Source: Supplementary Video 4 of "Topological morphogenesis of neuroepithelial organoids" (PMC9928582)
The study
The authors grow mouse embryonic stem cells (E14 line) as free-floating aggregates that develop into neuroepithelial organoids in four days. They measure the organoids' shape and topology in 3D, with and without drug treatments.

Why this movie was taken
It is the retinoic acid (RA) member of a pair; the other video shows an untreated organoid. RA, a morphogen in neural tube development, was added on day 2 (250 nM), and imaging began soon after. The organoid is labelled with SiR-actin (100 nM, a live dye for filamentous actin), shown in greyscale. The authors use this signal to outline both the outer boundary of the organoid and the apical cell surfaces, which face fluid-filled lumens. Single panel. Each frame is a maximum intensity projection of a light sheet stack (planes 3 µm apart, 200 µm deep), one every 30 min for 48 h. The printed clock gives hours after RA treatment, from 3.5 to 51.5 h. No scale bar is visible in the supplied frames.

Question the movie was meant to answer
How do the outer form and the internal apical surfaces of an RA-treated organoid change, if at all, between day 2 and day 4, and when?

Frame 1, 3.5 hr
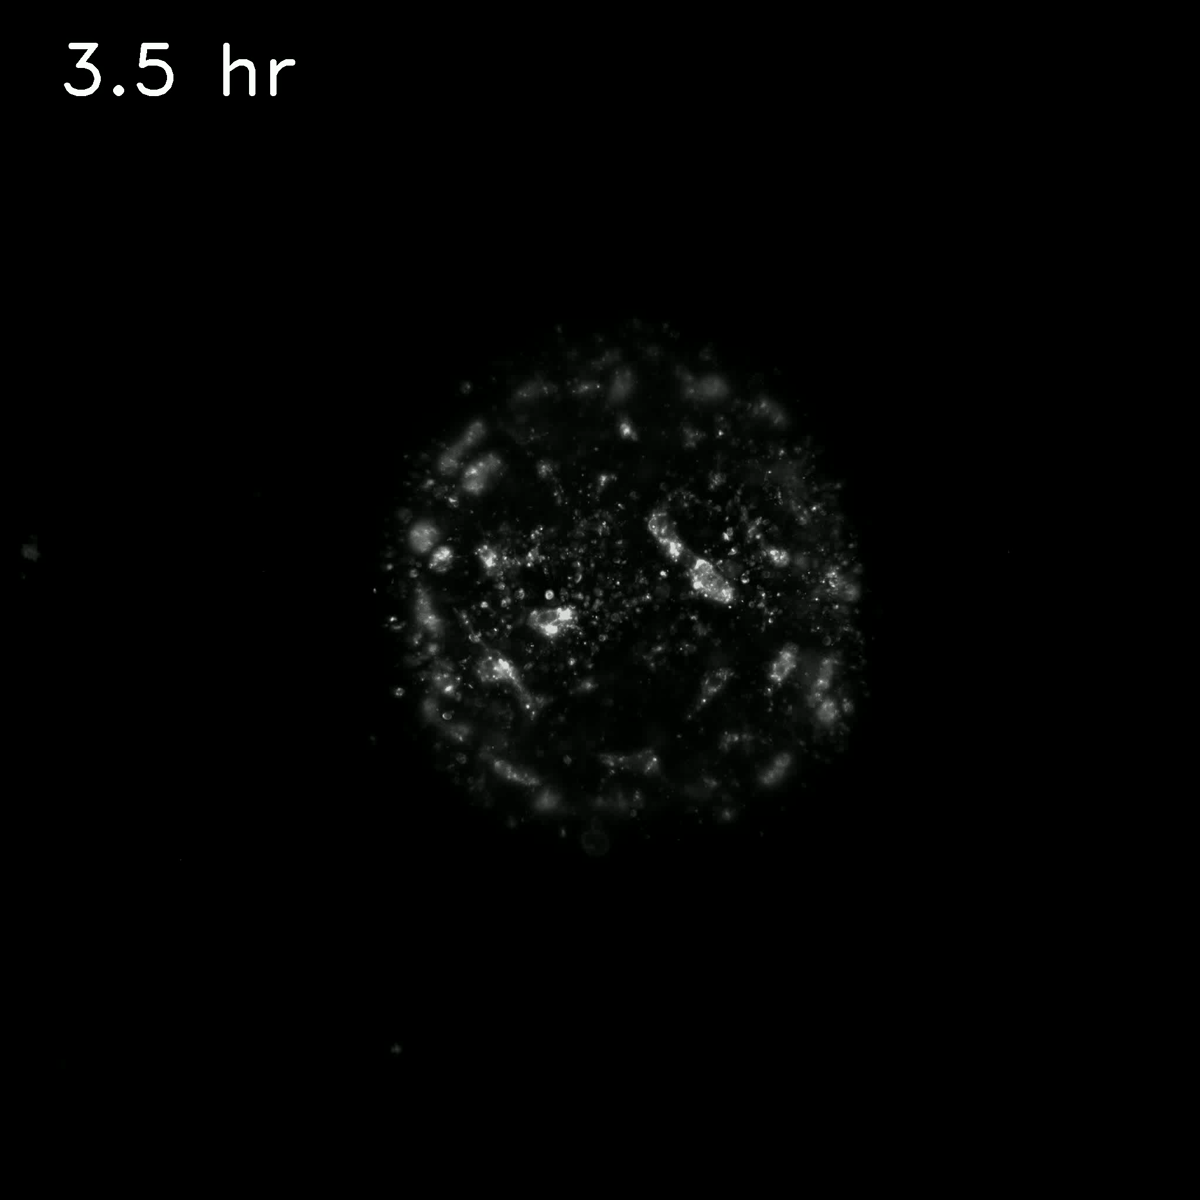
This aggregate of mouse embryonic stem cells is becoming a neuroepithelium, a sheet of elongated cells with basal and apical faces. In such epithelia, neighbours gather actin and myosin beneath their apical membranes, seal the edges with junctions and enclose fluid. Each lumen is thus a small pocket of shared apical surface, and pockets can grow, fuse or split as cells divide, contract and pump fluid. Retinoic acid acts through nuclear receptors to change transcription, and in the embryo helps pattern the neural tube; the movie asks whether tissue shape and lumen connectivity change under it, and when.

At 3.5 h the organoid is compact and nearly round, with no buds or folds. Polarity appears established locally but not coordinated across the tissue: SiR-actin marks some two dozen separate, often elongated patches, many near the periphery, which are probably apical surfaces around small or slit-like lumens. Two in the interior lie end to end, though the projection cannot show whether they connect. The many fine specks and tiny rings are probably cell fragments, blebs or dye-loaded vesicles rather than lumens. Since transcription and tissue remodelling take time, this many-lumen state probably largely predates the RA response.

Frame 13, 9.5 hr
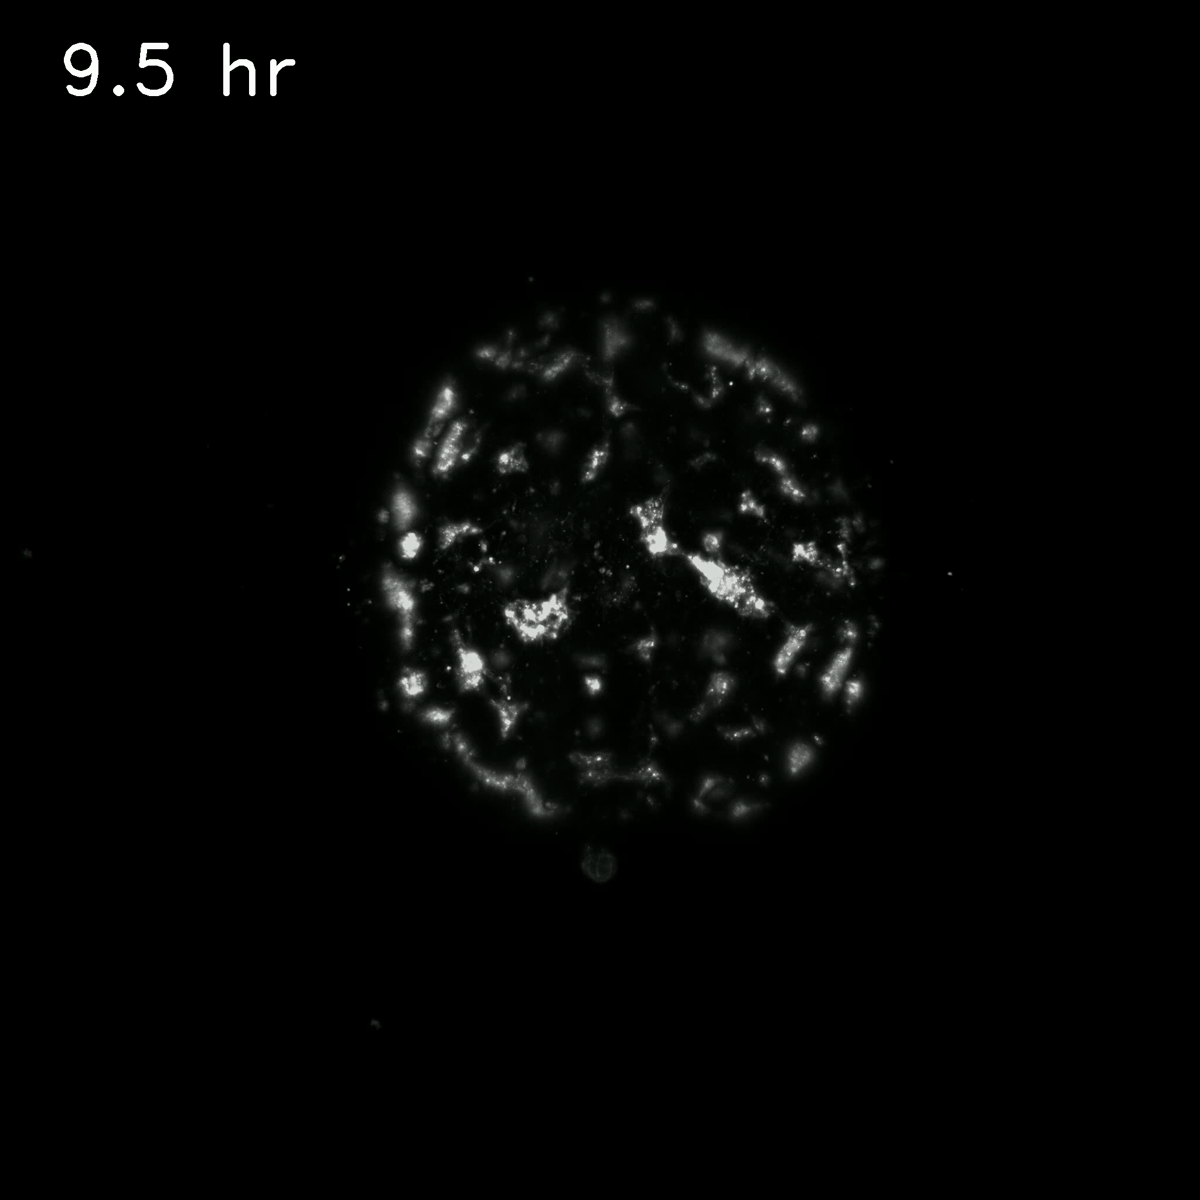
The cells are concentrating F-actin at their apical surfaces and enlarging some of them, but the organoid remains a many-lumen tissue. SiR-actin patches brighten and sharpen steadily, although continued dye loading could contribute. One interior patch broadens markedly after about 7.5 h, probably as more cells join its apical surface or its lumen opens. Near the surface, neighbouring patches lengthen into nearly continuous bands in two places, suggesting that adjacent lumens are joining, though overlap in projection could mimic this.

Connections do not only grow: the two interior patches lying end to end keep a narrow neck, and an elongated patch nearby resolves into two foci, perhaps by pinching or local contraction. The fine specks largely vanish by about 6.5 h, supporting the view that they were debris or vesicles. The organoid enlarges slightly and stays round, so apical reorganisation proceeds without outer folding. Without the untreated movie, none of this can be assigned to RA.

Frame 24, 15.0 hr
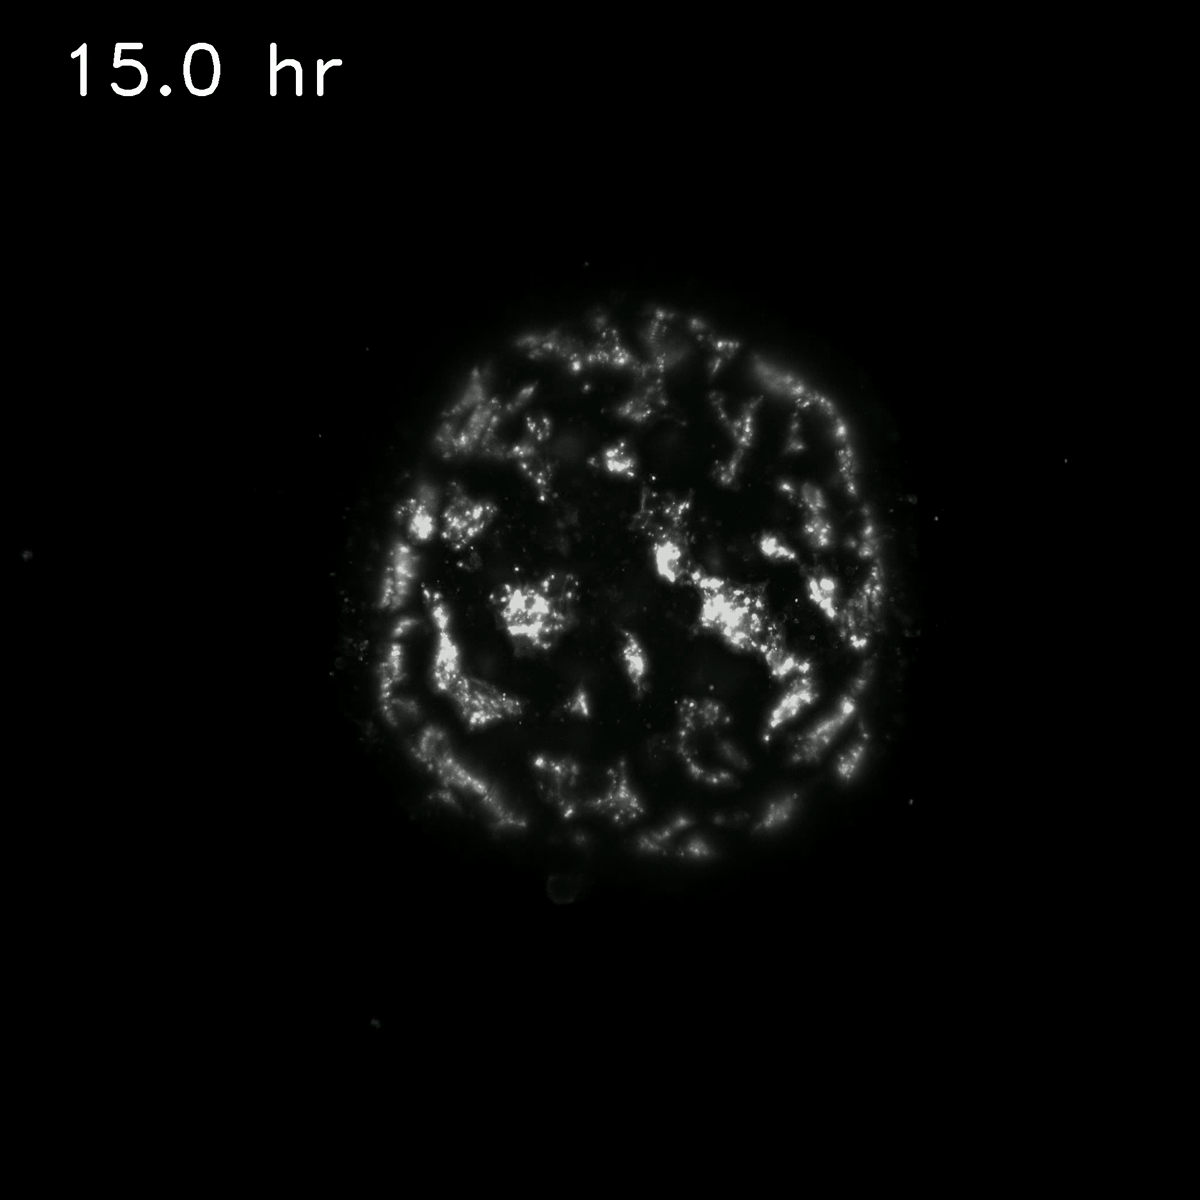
The tissue is now joining its apical surfaces into longer tracts, so lumens probably become fewer and larger. The clearest case is a pair of separate F-actin foci on one flank: a bridge fills in between them by about 11.5 h, and by 12.5 h they form one elongated patch that persists. On the opposite side, the larger of the two interior end-to-end patches sends a thin extension toward the periphery from about 11.5 h and reaches a neighbouring patch by 13 to 14 h. Intervening cells probably rearrange and extend their apical membranes along shared contacts, though continuous actin does not prove continuous fluid.

Fusion is selective: the end-to-end pair keeps its narrow neck, and several small foci stay isolated. Peripheral patches also align into longer arcs just inside the surface. The organoid grows modestly and remains rounded without buds, so internal topology appears to change before outer form. The timing allows an RA-driven transcriptional response, but this movie alone cannot show one.

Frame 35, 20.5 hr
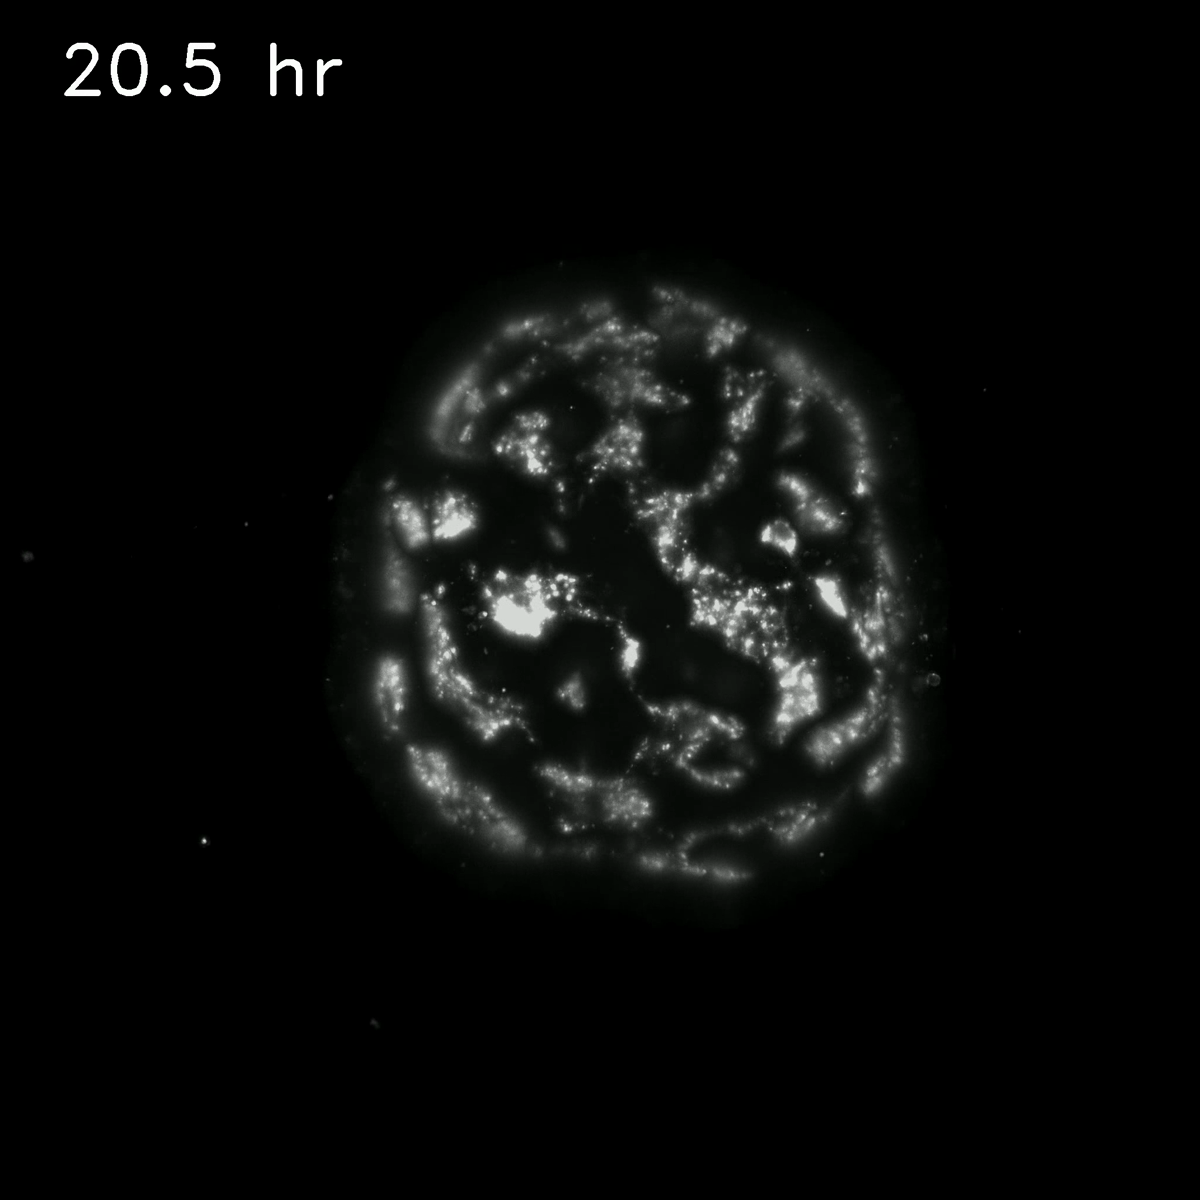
The tissue is now wiring its separate apical surfaces into a branched network, probably by neighbouring cells extending thin apical seams between lumens. Two chains show this. By 17 h a beaded F-actin thread joins the large bright patch to the small central focus, and by about 18.5 to 19.5 h a second thread runs from that focus to the looped patch beyond. Elsewhere a patch nearer the surface reaches the interior end-to-end pair by about 17 to 17.5 h, and this link then thickens. The pair's narrow neck also fills in, so the holdout noted earlier is yielding.

Threads appear within an hour or two and broaden more slowly, suggesting that contact precedes lumen opening. Not all last: a tail from another patch breaks into isolated specks by 20.5 h. One isolated focus becomes a ring with a dark centre, probably an opening lumen. The organoid enlarges slightly without clear budding, so internal connectivity still leads outer form.

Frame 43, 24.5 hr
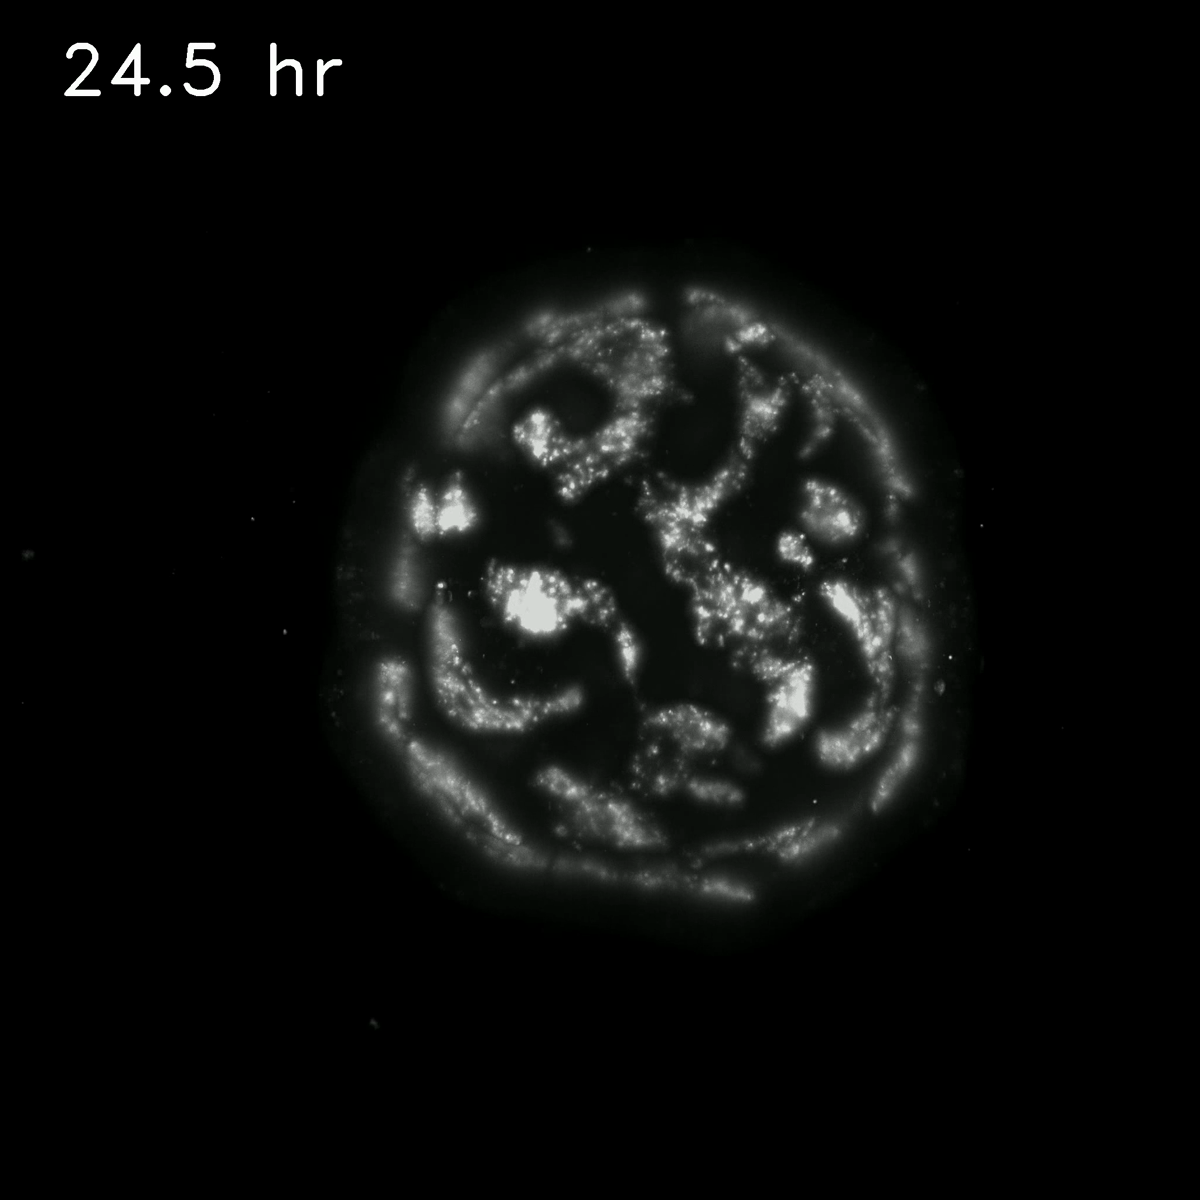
The cells are consolidating their branched apical network, drawing isolated patches into longer, wider tracts. The crescent on one flank takes in a small interior focus: the gap narrows to a thin bridge by about 23 h, and by 24 to 24.5 h the focus has become the end of a smooth arm. Two patches in another sector merge over 22.5 to 24 h into a hooked tract curving around an unlabelled region, probably cell bodies rather than fluid. Near the surface, a compact bright focus joins its neighbours, and peripheral patches close into longer arcs.

The thread from the large bright patch to the central focus thickens, supporting contact before widening, while the thread beyond stays very fine. The looped patch breaks up, leaving one limb separate. The isolated ring loses its dark centre by about 22.5 h, so it was not a steadily opening lumen. The organoid stays rounded and unbudded as it enlarges slightly, so topology is still simplifying without overt outer folding.

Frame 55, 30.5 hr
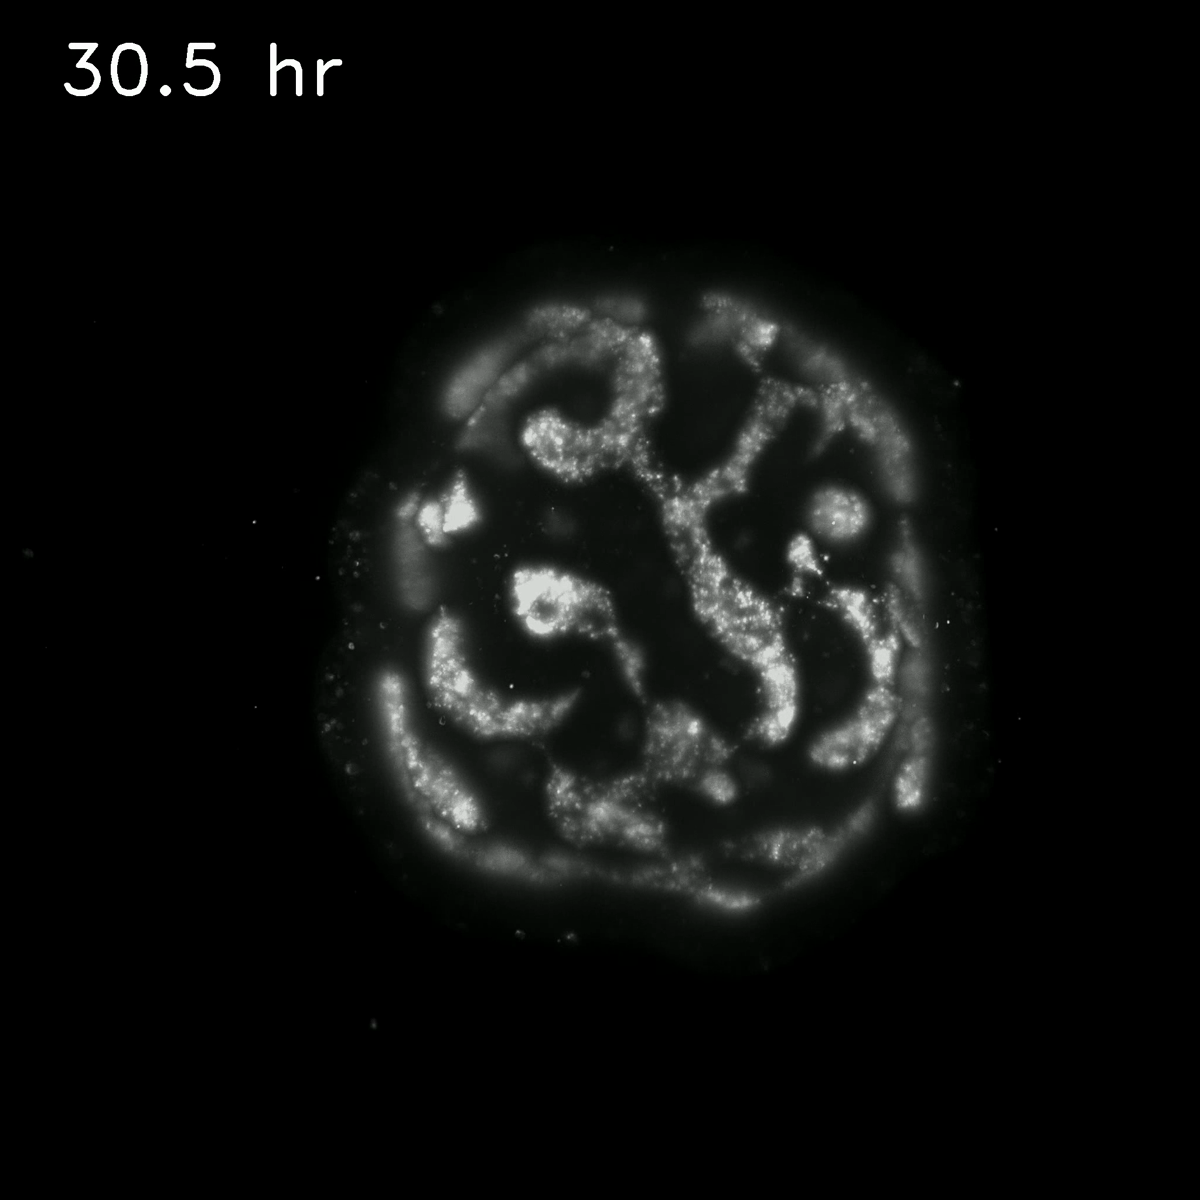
The cells are now joining separate apical tracts into one branched network and evening out its shape. F-actin specks bridge the gap between the hooked tract and the central tract from about 25.5 h, become a near-continuous seam by 27.5 to 28.5 h and then thicken, again contact before widening. The central tract loses its remaining necks by about 27.5 h and becomes a smooth band, probably because cells rearrange and apical tension levels out uneven stretches.

The looped patch, which had been breaking up, compacts and joins its neighbour nearer the surface, while fine threads reach toward it from the central tract and the crescent by 29.5 to 30.5 h. Some contacts remain tenuous: a small focus stretches toward the flank tract but is held only by beads, and the rounded focus beside it stays isolated in projection. A dark centre opens in the brightest patch from about 28.5 h, perhaps a widening lumen or cells enclosed by apical surface; projection cannot distinguish them. The organoid still shows no clear buds, but its outline has begun to depart from round: the flank beside the paired foci near the surface becomes faintly indented by about 27.5 h, by 2 to 3% of the organoid's diameter.

